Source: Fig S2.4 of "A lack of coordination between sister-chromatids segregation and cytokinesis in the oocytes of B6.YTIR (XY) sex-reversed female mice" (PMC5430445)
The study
The authors collect mature, metaphase II (MII) oocytes from XY female mice, which carry an intact Y chromosome yet develop ovaries, and from their XX littermates. The oocytes are matured in the body (superovulation) or in vitro. They are activated without sperm, and the second meiotic division is compared between the two genotypes.

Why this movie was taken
It is one of five time-lapse videos (S2.1 to S2.5) of single oocytes activated with 10 mM SrCl2 in calcium-free M16 medium, at 37 °C with 5% CO2 on an inverted microscope. By file order and the matching figure, this oocyte is from an XY female; whether it matured in the body or in vitro is not stated. Single panel, grey transmitted-light image with no fluorescent marker seen in the frames supplied; parts of neighbouring oocytes show at the edges. No clock or scale bar is visible in the frames supplied, and the frame interval is not given.

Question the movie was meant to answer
How does this oocyte behave after activation, does it divide and in what way, and do any polar bodies or pronuclei appear or change?

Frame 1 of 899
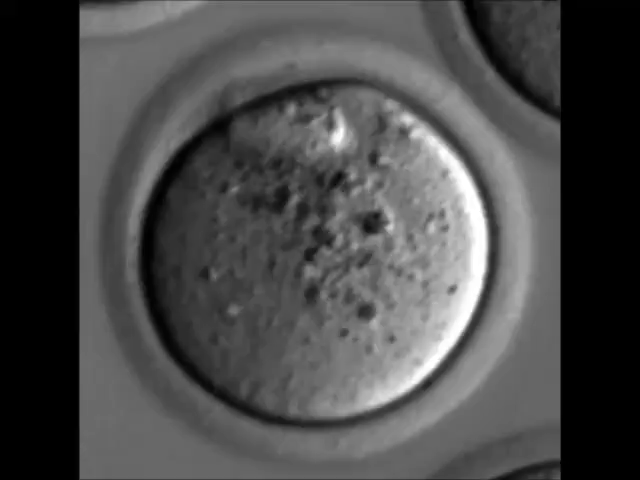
The cell is a mouse egg, probably still arrested at metaphase of meiosis II, enclosed by the zona pellucida, the glycoprotein coat seen as a thick ring around it. At this stage, Emi2 normally restrains APC/C, keeping cyclin B and securin stable, while the spindle sits beneath an actin-rich cortex. Sperm normally break this arrest with calcium oscillations. Strontium provokes similar oscillations through the egg's own channels and IP3 receptors, so CaMKII can trigger Emi2 destruction. Sister chromatids then separate, and an asymmetric cleavage expels one set in a small second polar body before a pronucleus forms. The experiment asks whether an XY female's egg, whose cytoplasm developed in an abnormal ovary, can carry out this sequence.

For now the egg is one undivided, nearly round cell, with no furrow, no pronucleus and no distinct second polar body. Its cortex is flattened on one side, where the perivitelline space widens; a faint body there may be a degenerating first polar body, or only zona texture. Vesicles and granules cluster through the central cytoplasm and toward that flattened side, leaving the rest smoother. The spindle cannot be identified without a label; the flattened cortex might overlie it, but that is a guess.

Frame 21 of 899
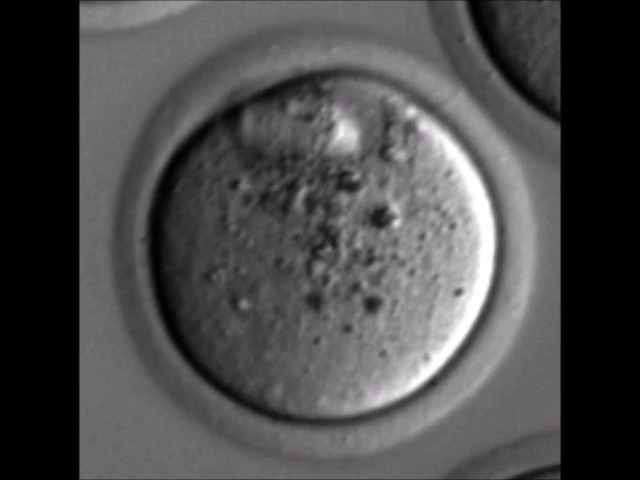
The egg has not visibly begun meiosis II exit: it remains a single cell, with no furrow, polar body extrusion or pronucleus. Strontium may already be driving calcium oscillations, but these need not change the egg's shape, and APC/C activation cannot be seen without a label. The larger inclusions keep roughly their arrangement while smaller granules shift locally, so the cytoplasm is moving gently rather than streaming as a whole.

The clearest change is at the flattened cortex, which looks slightly rounder, with less perivitelline space beside it. A smoother patch beneath it, edged by granules, is now better defined. It could be spindle-associated cytoplasm, since MII spindles exclude larger organelles, or a first polar body lying over the egg and pressing on it. If it is a polar body, some of the granules I placed in the egg's cytoplasm belong to it. A small rotation or focus change could also explain the difference, so I would not call it anaphase.

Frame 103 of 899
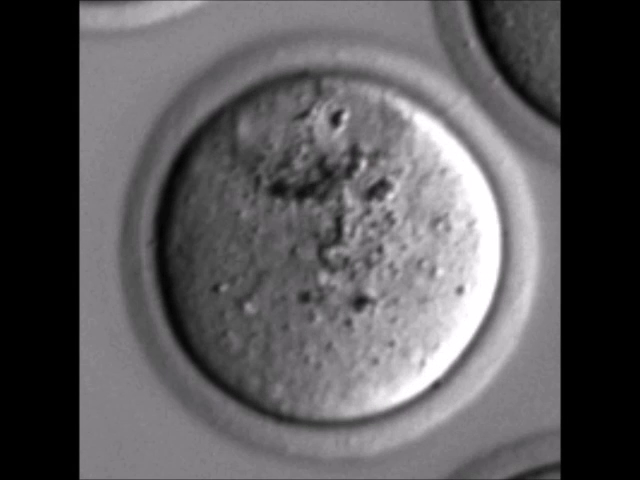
The egg is still one cell, but its interior is reorganising near the formerly flattened cortex. Granules beneath the smooth patch have drawn together into a dense band, and the large inclusion beside them has moved toward that side, while deeper and peripheral inclusions have barely shifted. This is regional transport rather than whole-egg rotation. In mouse MII eggs, Arp2/3-driven actin flow carries central cytoplasm toward the spindle and holds it against the cortex; that flow, perhaps strengthened by calcium-triggered actomyosin activity, could explain the direction here, though neither is visible.

The flattened cortex has rounded out gradually, so the change I noted earlier has persisted and is less likely to be a focus artefact. Cortical tension may be changing as the egg responds to strontium. A pit-like dark centre has appeared in the bright body at the patch's edge; it could be a vacuole or part of an overlying polar body. I see no clear furrow, newly extruded polar body or pronucleus, so meiotic exit remains unproven.

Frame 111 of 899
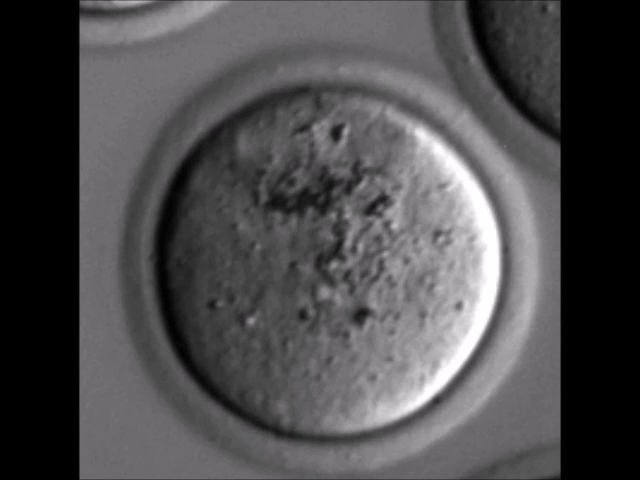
The egg has not taken a visible step out of meiosis II: it remains one round cell, with no furrow, extruded second polar body or pronucleus. Its contents, its zona and the neighbouring eggs have all shifted together, so this is movement of the field, not streaming or rotation inside the zona. Relative to its own cortex, the egg keeps its large inclusions, the dense granule band and the smooth patch almost where they were. The regional transport I described has therefore slowed or paused, or is too slow to show over this short interval.

The granules trailing from the band toward the egg's centre look more sharply chained, and the bright body around the dark pit has lost contrast. Local vesicle rearrangement is possible, but a slight focus change accompanying the shift could produce both. The pit itself persists, so it is a real structure, still either a vacuole or part of an overlying polar body. Calcium signalling and anaphase could be under way without showing here.

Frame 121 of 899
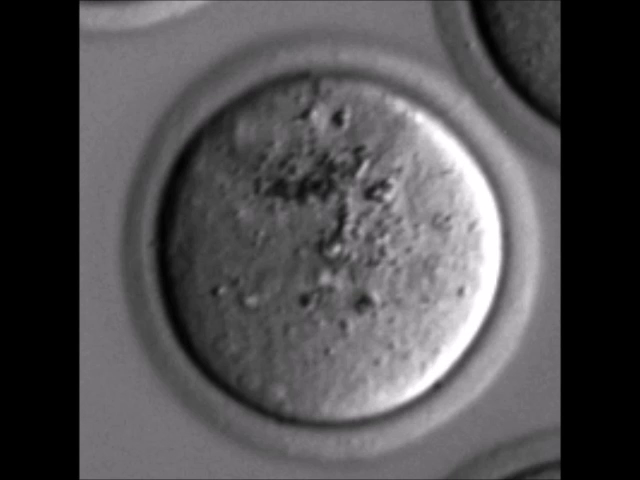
The egg remains undivided, with no visible furrow, second polar body or pronucleus, so it still gives no outward sign of leaving meiosis II. The egg, its zona and the neighbouring eggs have moved together again. Relative to its cortex, the egg holds its large inclusions, including those near the dark pit and those deep in the cytoplasm, nearly in place. The earlier movement toward the formerly flattened side has therefore not resumed at a detectable rate.

The dense band now looks looser and more granular, as if its vesicles have separated slightly. Local actin remodelling or gentle cytoplasmic stirring could do this, but so could a small focus change. Bright material beside the pit has regained contrast, so its fading in my last note was probably optical rather than vesicle rearrangement. The cortex stays rounded and does not bulge over the smooth patch. Strontium-driven calcium oscillations, or even anaphase, could be proceeding unseen.

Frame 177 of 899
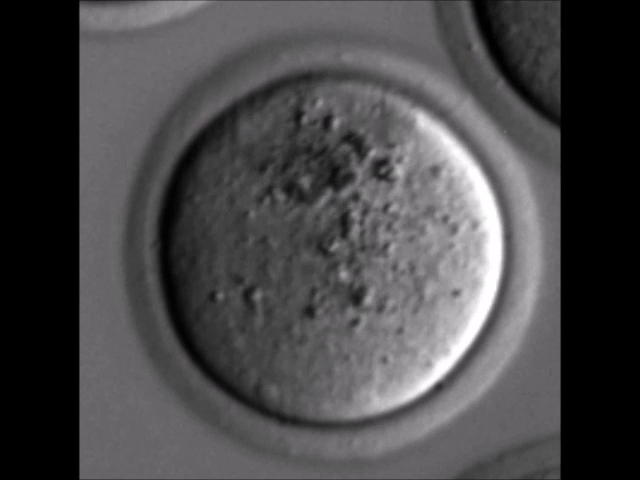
The egg is still undivided, but the regional transport that had seemed paused is moving again. The large inclusion beside the granule band has drifted gradually toward the formerly flattened cortex, while the pit and deeper inclusions have shifted much less, so this is not rotation of the whole egg. Over the same interval the band has spread into a broader, looser cluster. The loosening in my last note therefore looks like real dispersal, although focus may have contributed. Actin flow toward a cortical spindle, or calcium-triggered contractions, could stir vesicles this way, but neither can be seen here.

Two straight edges appeared briefly between the band and the inclusion, then faded. They could be the sides of a spindle, but granules lie between them and spindles usually exclude large organelles, so a passing boundary between cytoplasmic domains is as plausible. With no furrow, extruded second polar body or pronucleus, the egg still gives no outward sign of meiotic exit.

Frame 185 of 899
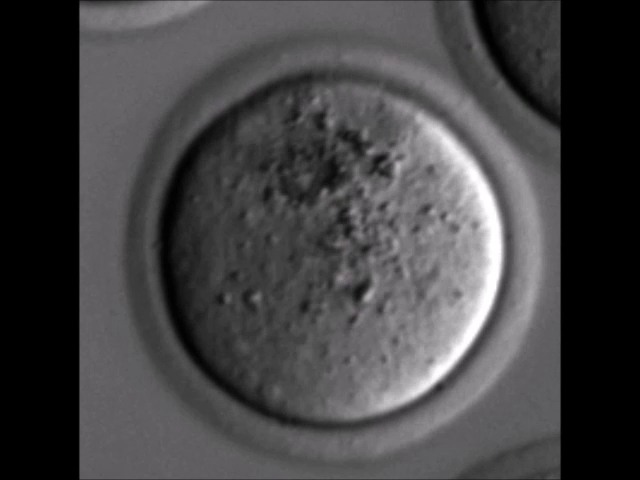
The egg is stirring its cytoplasm locally, but it remains one cell with no furrow, second polar body or pronucleus. Vesicles near the formerly flattened cortex have regrouped: the looser cluster below the pit is finely granular and more compact, and the dense material beside it now borders a rounder dark patch. The larger deep inclusions have moved only slightly and the egg's outline is in place, so this is not whole-egg rotation. Actin remodelling or calcium-triggered contractility could drive it, but a small focus change may contribute, since fine granules elsewhere sharpened or faded too. The change arrives in one step after a held image, so it need not be a sudden contraction.

A faint oblique edge between the band and the large inclusion, present at the start of this step, is lost. It ran at a different angle from the two steep edges that faded earlier, which favours passing boundaries between vesicle groups over the fixed sides of a spindle. The cortex beside the dark patch looks marginally flatter, too faint to call a furrow.

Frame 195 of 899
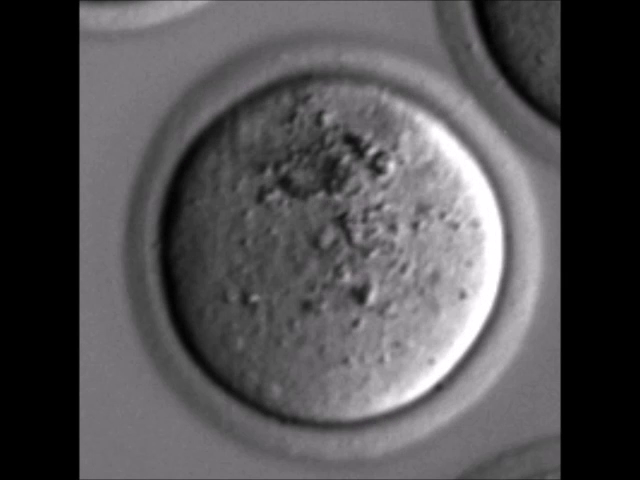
The egg keeps stirring its cytoplasm locally without dividing. Vesicles under the formerly flattened cortex have gathered into a clearer arc around the dark patch, while the cluster below it has opened and lined up along a short, bent boundary. The deepest inclusions and the egg's outline have barely moved, so this is again local rearrangement rather than rotation. Actin remodelling or calcium-triggered contractility could sort vesicles this way, but granules across the egg have also sharpened or faded, so a focus change probably exaggerates the difference.

The large inclusion beside the arc now shows a rounded outline with a brighter centre, which fits a vacuole or a cluster around one. The pit nearer the cortex has become a small body in relief, so it is not simply a hole. A small smooth oval beside the bent boundary may be a vacuole or granule-free cytoplasm; it is too small and indistinct to call a pronucleus. The slight cortical flattening in my last note has not developed into a furrow, and no second polar body has emerged, so meiotic exit remains unproven.

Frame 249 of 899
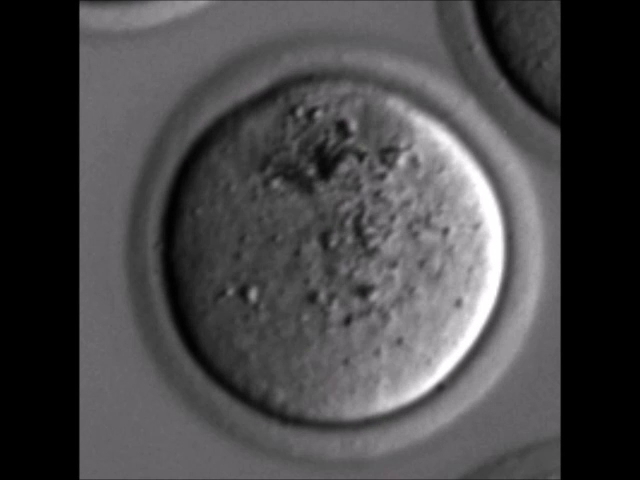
The egg is now changing shape, its first plausible outward sign of leaving meiosis II. The cortex beside the vesicle-rich region flattens gradually and, in the later part of the interval, dips slightly, leaving a low shoulder over the vesicles while the zona stays round. Local contraction is more likely than rotation, since the deep inclusions keep roughly their places. In strontium-activated mouse eggs, the midzone of the anaphase spindle first induces a one-sided furrow beside a protruding actin cap, and two-sided furrows form only after the spindle rotates [PMC3179692]. A dip on one flank therefore fits early anaphase, but it is still very shallow, and a passing calcium-driven contraction would look similar.

Vesicles beneath this cortex are still being carried toward it, so the cytoplasm keeps its earlier direction of flow. Dark material there first condenses into a compact mass, then opens into branching strands as the dip deepens. The large inclusion loses its rounded outline, and the small oval blurs into nearby granules, making a pronucleus still less likely.

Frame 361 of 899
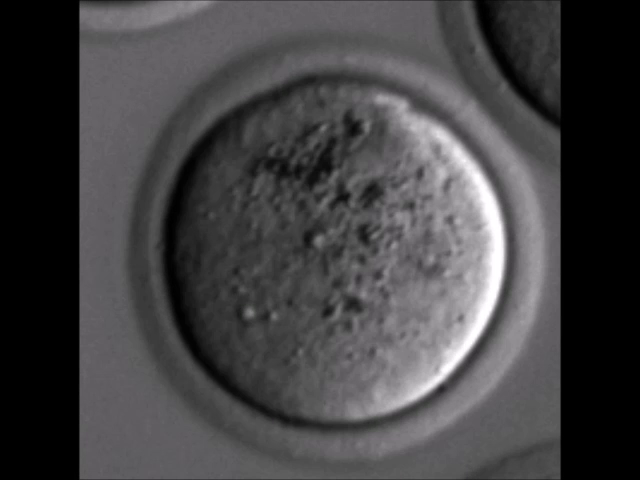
The egg is now probably in anaphase II and attempting an asymmetric division: the cortical dip in my last note has deepened and held, and a second, sharper notch has formed across from it. The two flank a low cap of cortex over the vesicle-rich region, as expected when RhoA and actomyosin constrict around a second polar body. The dip is deepest at about the time the notch is sharpest, midway, yet it is only about 1% of the egg's diameter deeper than before; the notch later broadens into a lip. Ingression is therefore shallow and not steadily deepening, and the cap is still joined to the egg.

The cytoplasm reverses at the same time. Vesicles under the cap had been drifting toward it; early in this interval that drift stops, and later they move away, at roughly half a percent of the egg's diameter per image. In activated mouse eggs the same reversal coincides with furrowing at anaphase and disappears when the furrow is blocked [PMC8448345], so the pairing makes a passing calcium-driven contraction less likely. Beneath the notch, a granule-free zone extends inward as the dark cluster at its inner edge retreats from the cortex, and vesicles across the gap line up in an oblique band. The zone could be spindle-associated cytoplasm, though no spindle or chromosomes can be identified. No pronucleus is visible.

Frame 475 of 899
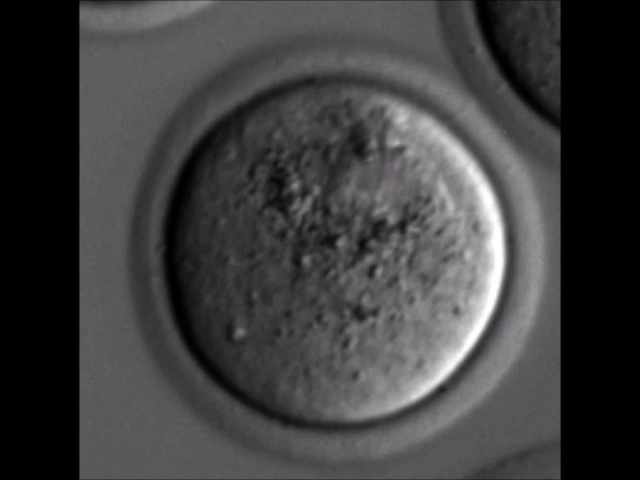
The egg abandons its asymmetric division: both cortical indentations persist at first, then relax one after the other, the dip first and the notch later, and the cap rounds back into one continuous outline without a separate polar body. The furrow edges were probably real but not sustained, as if RhoA and actomyosin contraction failed or the central spindle did not hold the furrow. In normal eggs two cortical protrusions form over the separating chromatids and only the one over the retained set collapses [PMC8448345]; here the visible cap collapses and no second protrusion appears, although one turned out of view cannot be excluded.

Vesicles nevertheless keep streaming away from the former cap, and do not return to the cap-directed drift seen before the dip. The granule-free zone has widened into a broad smooth domain that vesicles now border in an arc. A curved line has developed along its cortical side and persisted, so it may be a membrane fold, a cytoplasmic boundary or the edge of an overlying body. Spindle microtubules could exclude organelles here, but the domain lacks the closed envelope and nucleoli needed to call it a pronucleus.

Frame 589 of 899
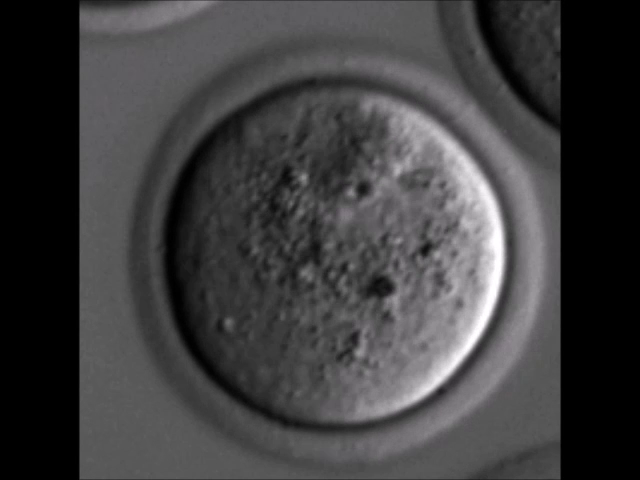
The egg is still one round cell, and its cortex has not indented again, so the relaxed furrow-like contraction has not been followed by a second attempt at polar body extrusion. Its cytoplasm continues to reorganise: the vesicle arc around the smooth domain breaks up gradually, and the domain drifts deeper, becoming less sharply bounded. Some vesicles at its inner edge resolve into a compact dark mass that persists and moves slightly inward, as does a small dark body on the cortical side. Coalescing vesicles or lipid-rich organelles could form the mass, although focus may affect how sharply it appears; it cannot be identified as chromatin.

The curved line I thought might be a membrane fold has faded, and a straight line near it came and went, favouring temporary cytoplasmic boundaries over a stable membrane. Continued actomyosin-driven flow is plausible. Nuclear reassembly after failed cytokinesis is also possible, but the domain has neither an envelope nor nucleoli that would identify a pronucleus.

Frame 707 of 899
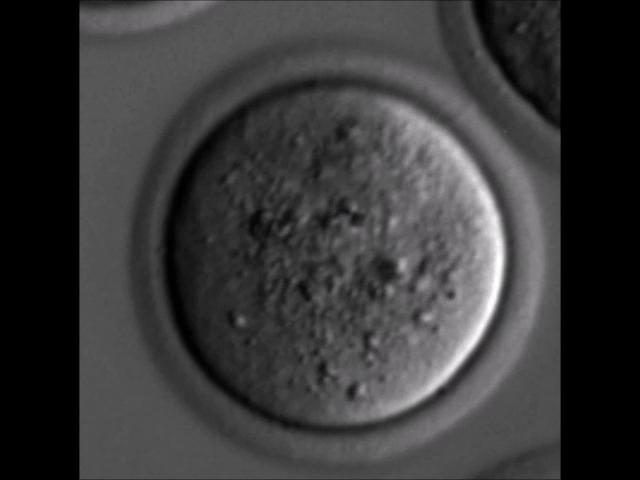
The egg remains one round cell and keeps remixing its cytoplasm, but the smooth domain no longer looks like a developing nucleus. The domain's edge toward the former cap sharpens to a straight, angular line, so its blurring in my last note was temporary; then it shrinks and fills with granules. A pronucleus would be expected to stay rounded, enlarge and show nucleoli. This looks more like an organelle-poor region being reclaimed by vesicles, perhaps after spindle microtubules disassembled, although movement out of focus could contribute.

Organelles close in around the domain as it disappears. The small dark body on its cap side drifts inward and joins others in a short chain, while the compact dark mass creeps the opposite way, reversing its earlier drift. Most vesicles under the former cap still move deeper, favouring slow actin-driven flow over whole-egg rotation. An egg still arrested, or returned to metaphase, would be expected to carry material toward the spindle's cortex, so the flow's failure to turn back makes exit from meiosis without cytokinesis more likely than arrest. It does not prove it, because neither chromatin nor spindle is seen. The cortex stays smooth, with no new furrow, second polar body or recognisable pronucleus.

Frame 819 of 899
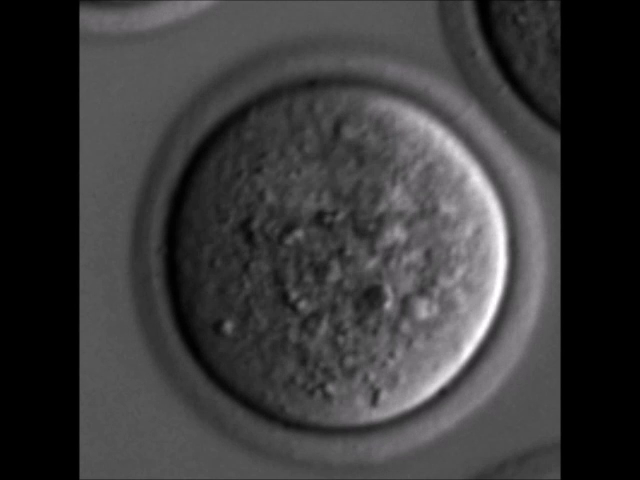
The egg keeps slowly remixing its contents and makes no new attempt at division: its outline stays round, with no furrow or second polar body. The chain of dark bodies loosens, while the compact dark mass drifts away from it, reversing direction again. Much of the cytoplasm still moves slowly away from the former cap, and vesicles now spread more evenly through the region the smooth domain occupied.

A new structure appears on the flank beside the dark mass: irregular granules give way to a small, smooth, rounded body. It could be a vacuole or a lipid-rich vesicle, but a small nucleus re-forming around chromosomes would also start smooth and round, so its later behaviour matters. Midway, central vesicles line up in curved rows around another rounded patch, but that patch is granular and its border changes, so a pronucleus there is unlikely. The dark mass ends rounder with a brighter rim, yet was irregular shortly before; changing focus or regrouped organelles explain this better than a nuclear envelope. Failed cytokinesis after meiotic exit remains more likely than continued or renewed metaphase arrest, since the flow has not turned back toward the cap, but chromatin labelling would be needed to decide.

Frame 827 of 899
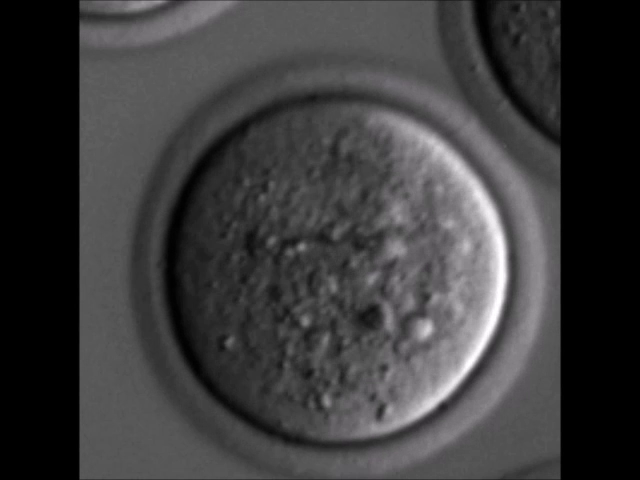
The egg has not visibly advanced or divided: it stays one round cell with a smooth cortex, and no furrow or second polar body appears. The egg, its zona and the neighbouring eggs have shifted together, so most of the apparent displacement is field movement rather than cytoplasmic streaming. Relative to its own cortex, the egg keeps the compact dark mass and most deep inclusions nearly in place.

Small local changes remain. The bright inclusion beside the dark mass looks rounder and sits slightly farther from it, and the dark bodies near the egg's centre line up more clearly in a row. Weak actin-driven stirring could do this, but a focus change probably contributes. The mass's bright rim has become a broader, softer crescent. In this relief-like contrast, a single refractile vesicle or lipid-rich cluster can look dark on one side and bright on the other, so the rim does not show a nuclear envelope. The mass is also small for a mature pronucleus, and no nucleoli are visible.

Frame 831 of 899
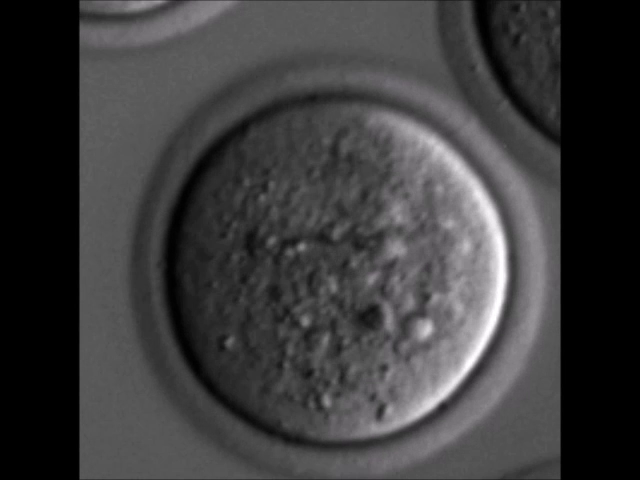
The egg shows no detectable change over this interval: it remains one round cell, with no furrow, second polar body or recognisable pronucleus. Its compact dark mass, neighbouring bright inclusion and central row of dark bodies all keep their places and shapes. Even the fine granules, which gentle stirring would be expected to shift, look the same, so this is probably a held image, as earlier in the movie, and not evidence that actin-driven flow has stopped.

The stillness therefore leaves the egg's cell-cycle state where it was. Exit from meiosis without cytokinesis and continued or renewed metaphase arrest both remain possible, because neither chromatin nor the spindle can be identified here.

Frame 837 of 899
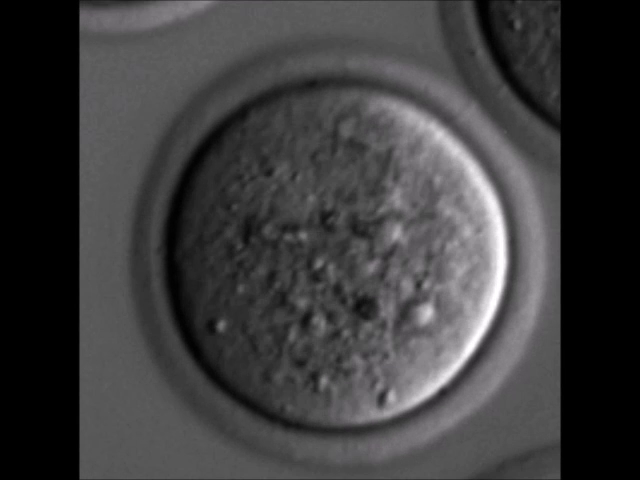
The egg is still stirring its cytoplasm without dividing. The change arrives in one step, supporting my reading that the stillness in the last note was a held image. The egg and its neighbours have shifted together, but relative to its own cortex the egg has moved some contents and not others. The dark mass has drifted away from the bright inclusion, which barely moved, while a small inclusion on the opposite flank has edged toward the cortex. The central row of dark bodies has broken into separate clusters, so it was a temporary alignment. These unequal paths again fit weak actin-driven flow, though a focus change probably alters the fine granules too.

The mass has lost its bright crescent, further weakening any reading of it as a nuclear envelope. A faint straight line now runs between the mass and the inclusion; similar lines came and went before, so it is probably a passing cytoplasmic boundary. No furrow, second polar body or recognisable pronucleus is visible.

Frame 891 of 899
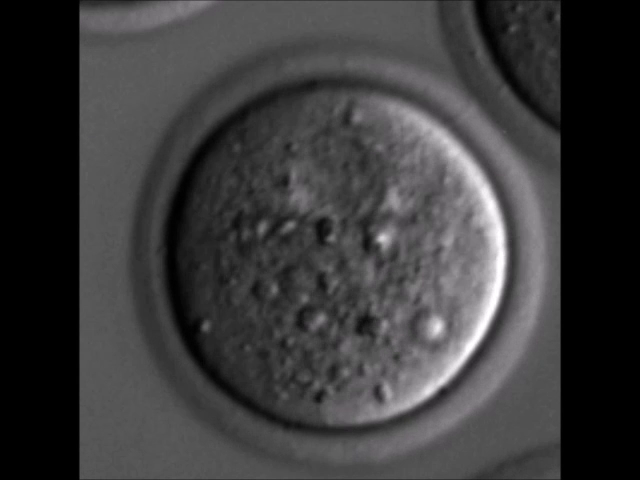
The egg nears the end of the movie as one round cell, still slowly stirring its cytoplasm, with a smooth cortex and no second polar body. The bright inclusion and a small one on the opposite flank creep toward their nearest cortex, while an inclusion near the far pole moves outward and sharpens. The general drift away from the former cap has weakened and is no longer clear beneath it. The dark mass drifts the same general way as the bright inclusion but breaks from a compact disc into an irregular cluster, which fits regrouping organelles better than a nucleus.

The bright inclusion instead stays smooth and round throughout, about a tenth of the egg's diameter, and a smaller bright body sharpens nearer the centre. No nucleolus shows inside the inclusion and it is small for a mature pronucleus, so a vacuole or lipid-rich body is probable, but a small nucleus cannot be excluded. The faint straight line vanished and briefly returned, so it is not a stable membrane. The transient cortical indentation remains the egg's only division-like act. Failed cytokinesis after meiotic exit is the better reading, because the cytoplasm reversed with the indentation and did not return to a sustained flow toward the cap; metaphase arrest is not excluded without chromatin labelling, and one egg cannot tie the outcome to XY genotype.

